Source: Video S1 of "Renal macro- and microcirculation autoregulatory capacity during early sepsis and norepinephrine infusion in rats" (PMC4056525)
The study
The authors set arterial pressure at several levels by blood removal in anaesthetised, ventilated adult male Wistar rats, with or without sepsis (cecal ligation and puncture) and/or norepinephrine infusion, and measure renal artery flow and the small vessels of the kidney cortex.

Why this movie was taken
It illustrates the imaging used for the small-vessel measurements. A handheld Sidestream Dark Field (SDF) camera rests lightly on the exposed left kidney and views the superficial cortex, including peritubular capillaries. No dye or fluorescent marker is used; in SDF imaging haemoglobin absorbs the light, so vessels containing red blood cells look dark on a grey background. Single greyscale panel, 153 frames. The methods describe 10-s recordings, stabilised and averaged for analysis; whether this file is raw or processed, its frame interval and its scale are not given. The animal's group and arterial pressure are not stated.

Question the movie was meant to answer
What can be seen inside the cortical vessels over time, and is it clear enough to follow and measure in individual vessels?

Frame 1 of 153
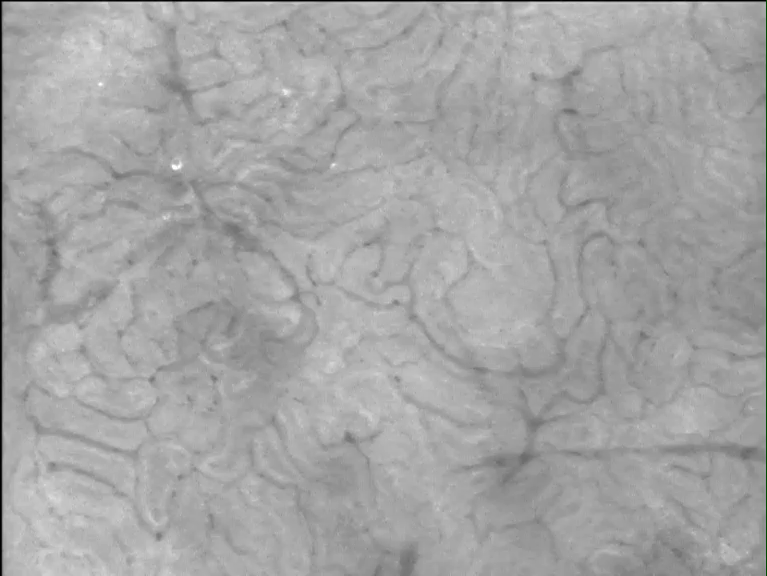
The superficial cortex is a felt of proximal and distal tubules wrapped in peritubular capillaries. In the kidney generally, glomeruli filter plasma, and efferent arterioles then carry the remaining, protein-rich blood into these capillaries, which take back the fluid and solute the tubules reabsorb and supply them with oxygen before draining into cortical veins. Afferent arterioles normally constrict or dilate to keep this flow steady as arterial pressure changes. The study asks whether that control survives early sepsis and norepinephrine, so it needs capillaries in which red-cell movement can be followed.

Here the network holds blood: haemoglobin outlines thin, winding vessels that curve around pale, sausage-shaped bands, probably tubule loops. At several points capillaries meet broader trunks in star-like junctions. These could be efferent arterioles welling up to feed the capillaries, or venules collecting from them; flow diverging or converging there would decide. Blurred, broader dark stretches are probably vessels running deeper.

Many thin vessels are sharp enough to trace, though fainter ones merge into the tissue. One frame shows that red cells fill these vessels, not that they are moving, and pale gaps could be tubule, plasma-filled capillary or vessels out of focus. Nothing here reveals sepsis or arterial pressure.

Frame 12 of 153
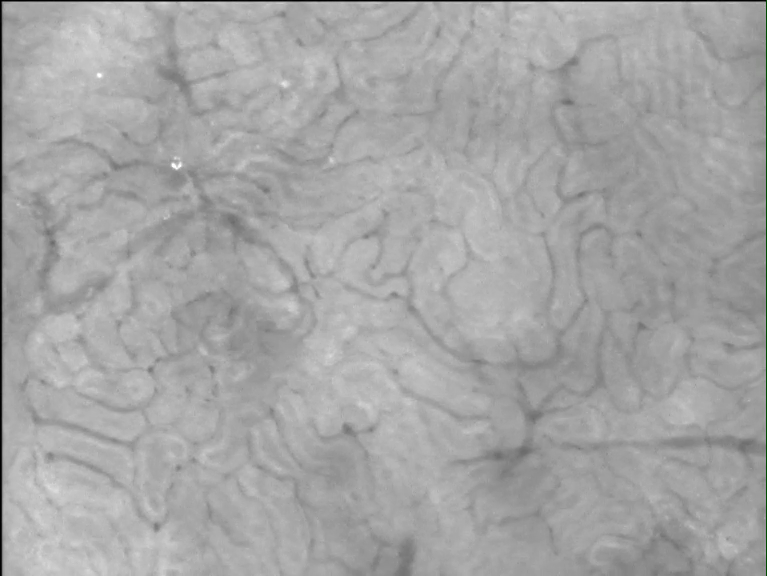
The capillary bed is perfused, and blood leaves the upper-left star-like junction. Between about frames 5 and 11 a faint pale gap in the red-cell column sets off beside that junction and runs outward along a fine branch between the tubules, about two capillary widths per frame. In other SDF work, leukocytes appear as round bright defects in the red-cell column and plasma gaps also interrupt it [PMC6164176]; the gap could be either. Outward flow suggests that this junction feeds capillaries, as star vessels stemming from efferent arterioles do in rat kidney [PMC10034006], although one passage in one branch is thin evidence. A second gap follows a hook-shaped capillary in the upper-right cortex.

The network keeps its layout, and no vessel clearly widens, narrows or empties, which is not a test of autoregulation.

The cortex creeps only slightly until frame 10, then tubules and vessels slide together by a little over a capillary width by frame 12. Vessels move with their surroundings, so this is tissue displacement, probably a ventilator breath or arterial pulse moving the kidney under the camera.

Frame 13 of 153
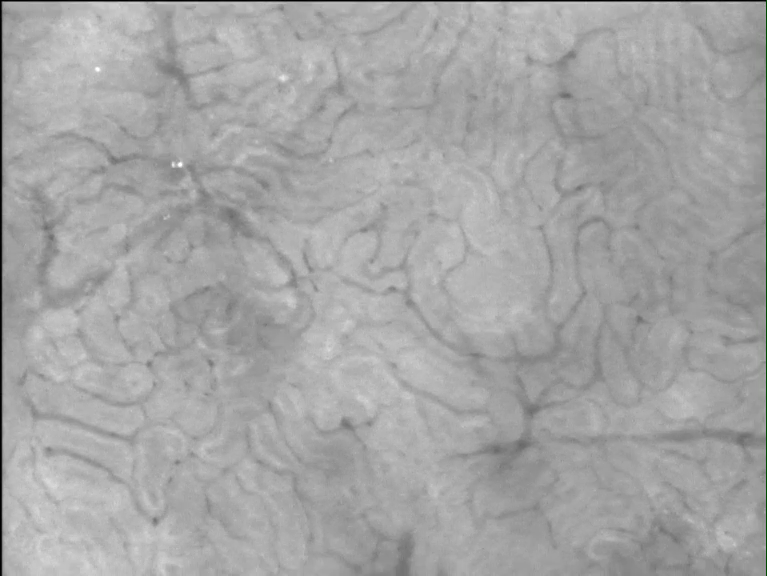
The kidney cortex is still being moved mechanically, with no sign that its circulation is adjusting. Within this single frame step, tubules, peritubular capillaries and both star-like junctions slide together in nearly the same direction by about a capillary width. This continues the motion noted at frame 12 and still fits a ventilator breath or arterial pulse pushing the kidney against the camera, though one step cannot separate the two.

The vessels keep their calibre, branching and red-cell filling as they move. In other rat kidney work, myogenic constriction develops over seconds, probably far longer than this step.

Blood gaps travelled about two capillary widths per frame earlier, so tissue motion is now half as large as blood motion and must be subtracted before flow can be read. No gap can be followed with confidence across this one step, so it adds nothing on flow direction.

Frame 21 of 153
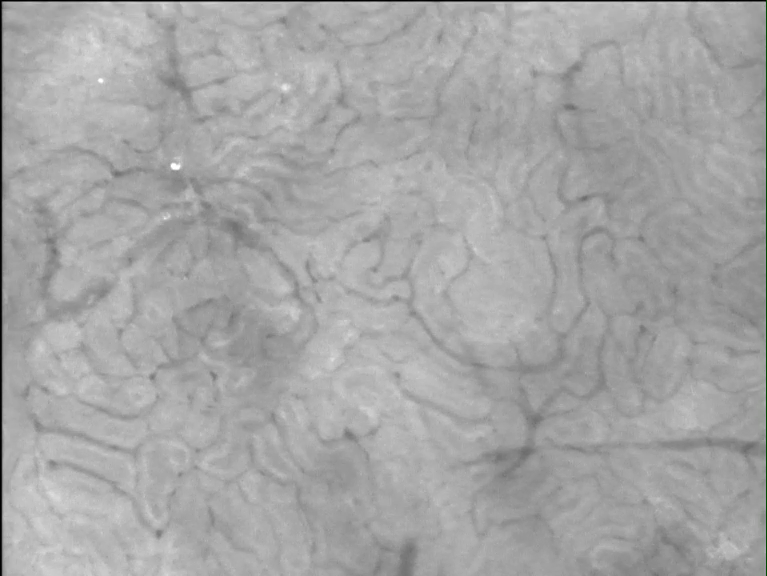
The kidney cortex is pushed to its farthest point and then returned, and its circulation shows no adjustment. Tubules and capillaries travel almost one more capillary width by frame 15, hold there until about frame 17, then reverse. By frame 21 they have come back a little more than two capillary widths, still short of where they started before the push. Push, hold and return look like lung inflation and recoil, although a single cycle cannot exclude pulse or hand movement. The upper-left cortex returns slightly ahead of the lower star-like junction, so the soft parenchyma also deforms.

Blood keeps moving meanwhile. Around frames 17-20 a faint pale gap runs along the upper of the two parallel capillaries in the lower-left cortex, toward the hairpin-shaped tubule, at about four capillary widths per frame. It moves much faster than the tissue and along the vessel, so it is flow rather than displacement.

The capillaries stay filled and none clearly changes calibre, so the push has not visibly squeezed them empty. Uneven displacement means a single whole-image shift would not stabilise every vessel.

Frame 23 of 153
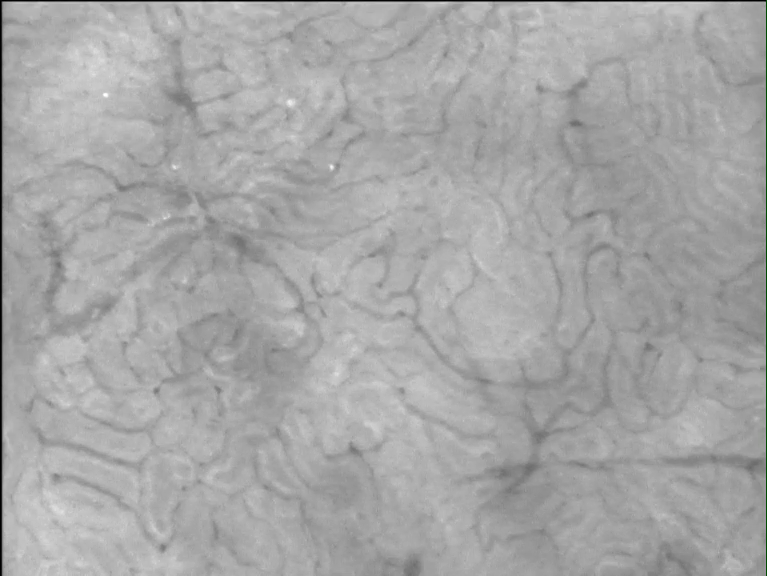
The kidney cortex completes most of its return and overshoots. Tubules and capillaries travel a further two capillary widths or slightly more in two steps, carrying them past the position they held before the push. Recoil after a breath could do this if the probe and the soft cortex do not settle together at once. The lower star-like junction now moves slightly farther than the upper-left region, the reverse of the preceding frames, so one part of the parenchyma lags and then catches up.

Flow is visible through this motion. In the hook-shaped capillary of the upper-right cortex, a pale gap enters the upper end of the hook and travels down to its bend over these frames, at about two capillary widths per frame relative to the surrounding tubules. The vessel is therefore perfused while the tissue recoils, and its direction is from the upper end toward the bend.

Peritubular capillaries keep their branching and calibre. Flow at the lower star-like junction is still unresolved.

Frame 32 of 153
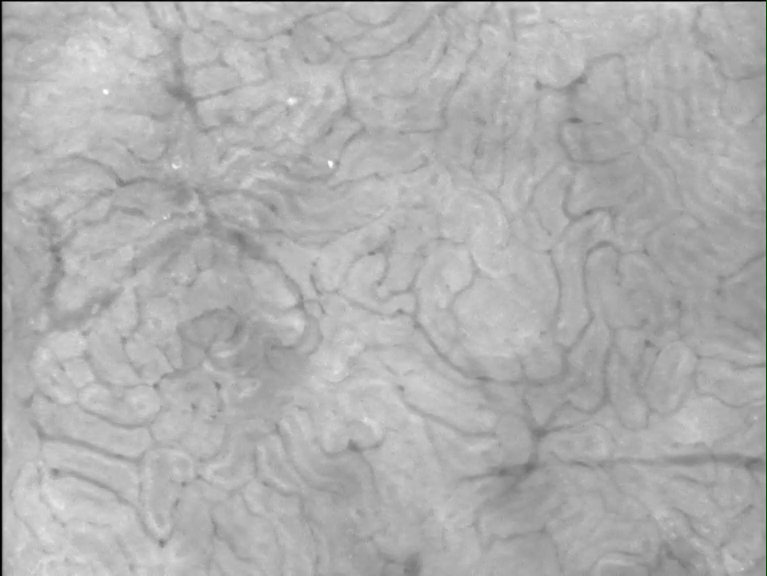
The kidney cortex comes to rest and settles, while blood continues to leave the upper-left star-like junction. After a last small movement at frame 24, tubules and vessels creep back by less than a capillary width, the upper-left cortex more than the lower junction, as soft parenchyma relaxing after recoil would.

From about frame 28 to 32 a pale gap moves outward along the long capillary on the side of the upper-left junction opposite the branch seen at frames 5-11, about two capillary widths per frame. Two branches on opposite sides now carry blood away, which strengthens the reading of this junction as the surface end of an efferent arteriole. The gap in the upper-right hook also continues around its bend.

The vessels keep their calibre. Capillaries and tubule borders look clearer by frame 32, but the whole field has brightened and gained contrast steadily since about frame 23. A change of camera gain or processing explains this better than altered focus or refilling with red cells.

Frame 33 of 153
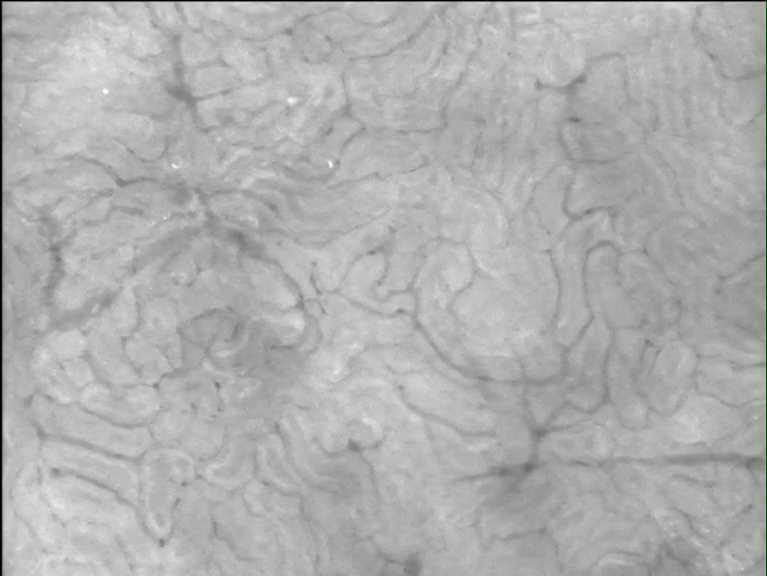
The kidney cortex stays at rest in this single step, and flow continues in it. Tubules, both star-like junctions and the capillaries between them hold their positions, and no peritubular capillary changes calibre or branching.

In the upper of the two parallel capillaries in the lower-left cortex, a short pale gap appears near one end, where the vessel meets a dark dot, and was not there at frame 32. A plasma gap or leukocyte entering the red-cell column would look like this; the next frames must show it moving before it counts as flow. In the long capillary leaving the upper-left junction, the gap seen over the preceding frames is one step farther out.

Fine texture also changes across tubules, where no red cells travel, because image detail alternates in crispness from one frame to the next. Video compression produces that pattern, so only changes that move along a vessel should be read as blood.

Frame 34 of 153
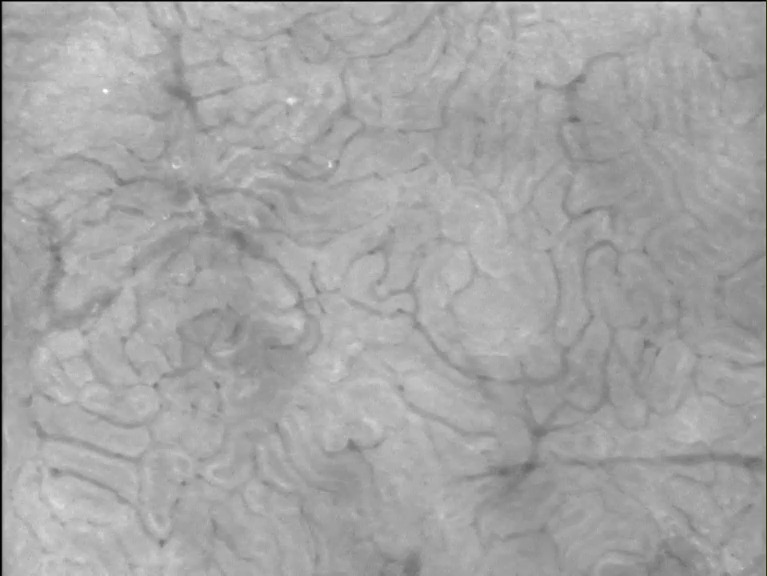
Blood is flowing through the upper of the two parallel capillaries in the lower-left cortex. The pale gap that appeared near its end at frame 33 is now well along the vessel, about four capillary widths away after one frame, heading for the hairpin-shaped tubule. The tissue barely moves in this step, so the shift belongs to the blood. It is the same direction and speed as the gap seen here around frames 17-20. The capillary's dark column closes again behind the gap, so red cells follow it.

The lower capillary of the pair shows no such gap here; a densely filled column can look unchanged whether blood is flowing or stalled. Small dark dots persist where capillaries meet or end, including this vessel's blunt end. They are probably places where vessels turn down between tubules, so light crosses more haemoglobin.

The whole field darkens and loses contrast abruptly, ending the gradual brightening. A one-frame change over tubules and vessels alike is camera gain or processing, not blood loss.

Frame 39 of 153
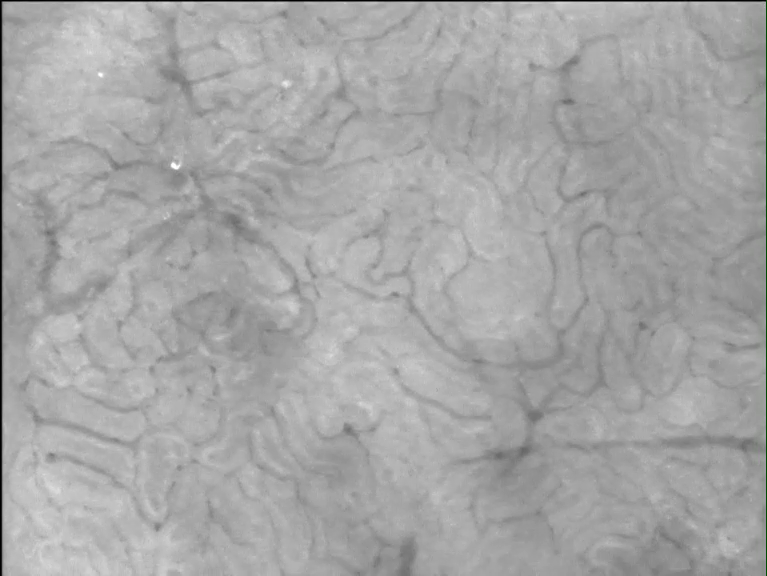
A second push begins while blood flows through both parallel capillaries. Tubules and vessels barely move until frame 35, then slide together by about two and a half capillary widths by frame 39, in the same direction as the push that began at frame 11. The 25-frame spacing suggests a regular driver such as the ventilator, although two pushes are few.

In the upper parallel capillary, the gap seen at frames 33-34 crosses the rest of the vessel and reaches the border of the hairpin-shaped tubule by about frame 36, then turns along it. In the lower capillary, another gap emerges from the dark dot at the blunt end near frame 37 and runs the same way at about two and a half capillary widths per frame, slower than in its neighbour. The blunt end is therefore an inlet: blood rises there from deeper between the tubules. That supports fixed turning points over trapped red cells for this dot.

The parallel capillaries keep their calibre as they are displaced.

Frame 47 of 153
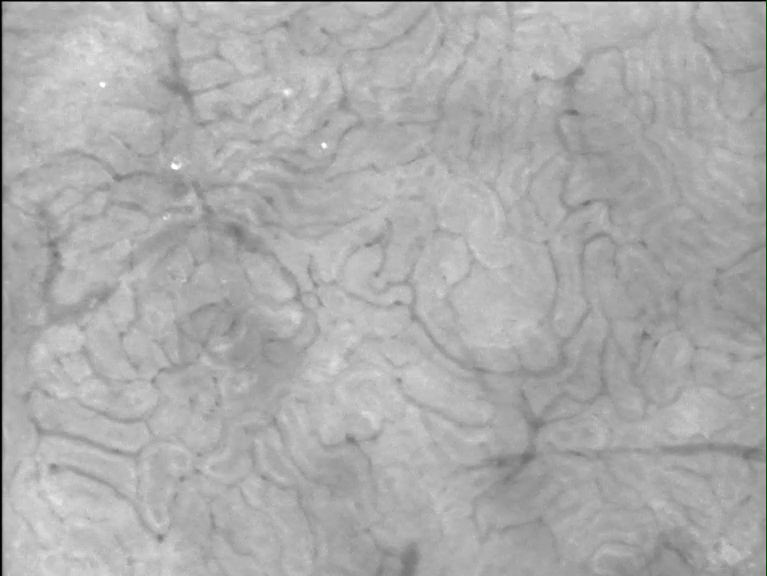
The kidney cortex is held at the end of its push and then starts to return. Tubules and vessels move slightly farther until frame 41, stay there until about frame 43, then reverse and travel back one and a half to two capillary widths by frame 47. This repeats the push, hold and return of frames 11-23, at a similar pace, so breathing now looks the most likely driver. The lower star-like junction lags a little behind the parallel capillaries, so the soft parenchyma again deforms.

Blood moves through several capillaries meanwhile. The gap in the lower parallel capillary finishes its run alongside the hairpin-shaped tubule by about frame 43. From frame 44 another gap climbs the capillary loop beside the large rounded tubule, about three widths per frame, moving away from the arc that runs beneath that tubule.

Peritubular capillaries keep their calibre. Brightness and contrast climb steadily across the whole field again, so clearer capillaries do not mean recruitment.

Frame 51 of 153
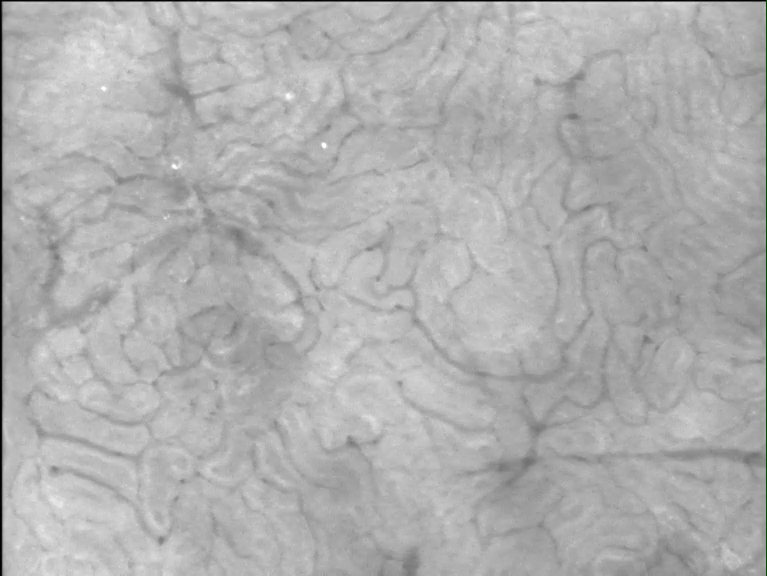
The kidney cortex finishes its recoil and comes to rest, while blood rounds the capillary loop beside the large rounded tubule. Tubules and vessels move by less than a capillary width, until frame 49, then only creep. They have come back close to where they rested before the push, as tissue recoiling after a breath would.

The gap that climbed the loop is followed by a longer pale stretch, which passes up the limb and over its top between frames 48 and 51. In the long capillary leaving the upper-left junction, a gap again runs outward, repeating the direction seen at frames 28-32.

With the lower star-like junction still, its anatomy is readable: several capillaries meet there, and a broader trunk runs laterally from it just under the surface. Star vessels at the rat kidney surface stem from efferent arterioles [PMC10034006], but a trunk could also be a draining venule, and no flow has been seen at this junction yet. Outlines at frame 51 are clearest because the whole field is near its brightest and most contrasted.

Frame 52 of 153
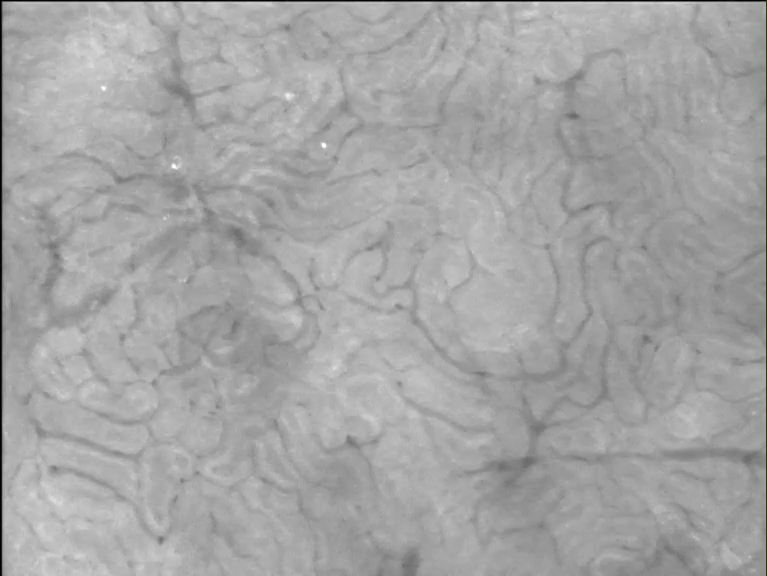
Blood keeps moving over the top of the capillary loop beside the large rounded tubule. In this one step, the pale gap at the crown of the loop slides on toward its far limb by about two capillary widths, while tubules and vessels themselves hold still.

Around the upper-left junction, the capillaries and broader trunks keep their calibre and branching. Several fine capillaries among the rounded tubules look fainter, but the whole field darkens and loses contrast in the same step, exactly as at frame 34, so red cells have not left these vessels. A change of camera gain or processing explains it.

Counting capillaries in single frames could therefore mistake a change of display for loss of perfusion. Averaging a stabilised recording would steady the count, but would also blur the passing gaps that reveal flow. Those gaps have so far left the upper-left junction in two branches, so it probably feeds the capillaries.

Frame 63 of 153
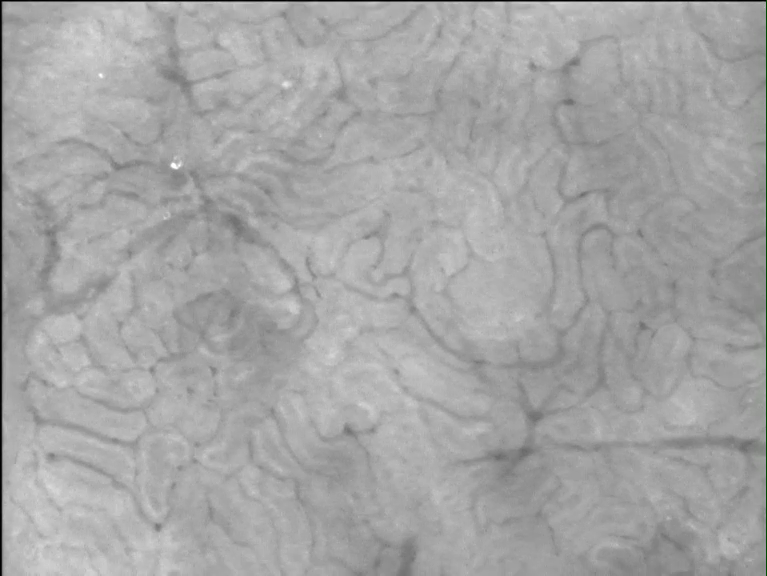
Blood is leaving both star-like junctions as a third push begins. From frame 53 to about 57 a pale gap runs outward along the long capillary from the upper-left junction, as before. Around frames 59-61 another emerges from the lower star-like junction and by frame 63 has travelled well along its ascending side branch, about two and a half capillary widths per frame. Blood therefore flows from this junction into a capillary, which makes it a feeding point, probably the surface end of an efferent arteriole, rather than a collecting venule. A third gap runs along a capillary farther from the junction, away from it, from about frame 60.

The broad superficial trunk shows no gap that can be followed, so its own role is still open.

Tubules and vessels creep slightly until frame 60, then slide together by about one and a half capillary widths by frame 63. Pushes began near frames 11, 36 and now 61-62, an even spacing of about 25 frames that fits a ventilator. Calibre does not visibly change.

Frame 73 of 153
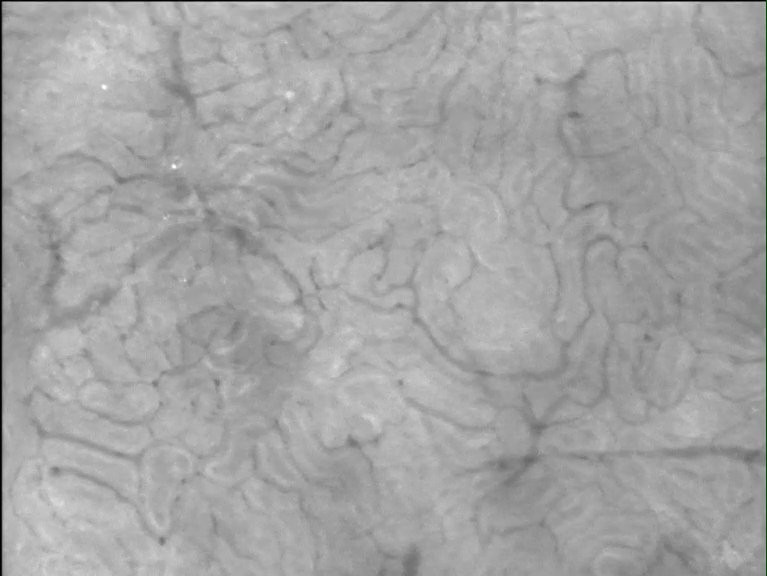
The kidney cortex is pushed and returned again, while blood from the lower star-like junction spreads into its capillaries. The gap that left the junction near frame 61 reaches the next capillary fork and continues up the long branch beyond it until about frame 67. The other gap runs to the dark dot at the end of its capillary by frame 65 and vanishes there. The vessel probably turns down between tubules at that dot, so some dots are outlets from the surface just as the blunt end of the lower parallel capillary is an inlet.

Tubules and vessels move just over a capillary width by frame 65, hold until about frame 67, then reverse and travel roughly three widths by frame 73, ending beyond their frame-63 position. The gaps keep their direction along the vessels while the tissue is pushed, so the movement does not visibly stop or reverse flow in these capillaries.

The broad bands, trunk and capillaries keep their calibre. Lung inflation and recoil remain the likely driver.

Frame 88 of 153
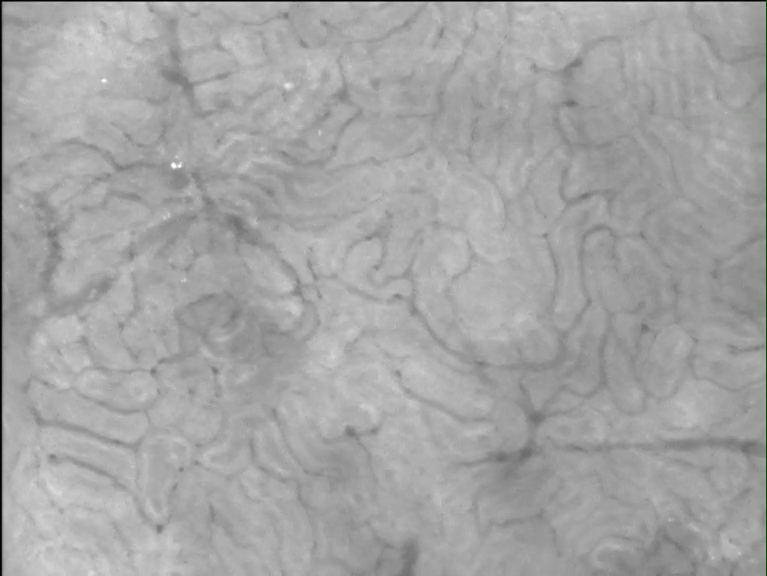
The kidney cortex rests through the end of one breath-like cycle and is pushed again, with capillary flow continuing throughout. Tubules and vessels finish their return by frame 75, creep until frame 85, and by frame 88 have slid together by about one and a half capillary widths. Pushes began near frames 11, 36, 61-62 and now 86-87, so the regular spacing further supports the ventilator.

From frame 73 a gap rounds the hook-shaped capillary in the upper-right cortex, in the direction seen at frames 21-27. From about frame 75 to 80 another climbs the capillary flanking the large rounded tubule and ends at a dark dot, probably where the vessel dives. Around frames 87-88 gaps appear in branches on both sides of the upper-left junction, moving outward.

The broad bands and superficial trunk show no pulse-like widening; any arteriolar pulsation may be too small to resolve. The capillary arc beneath the large rounded tubule keeps its calibre and haemoglobin contrast as the push begins.

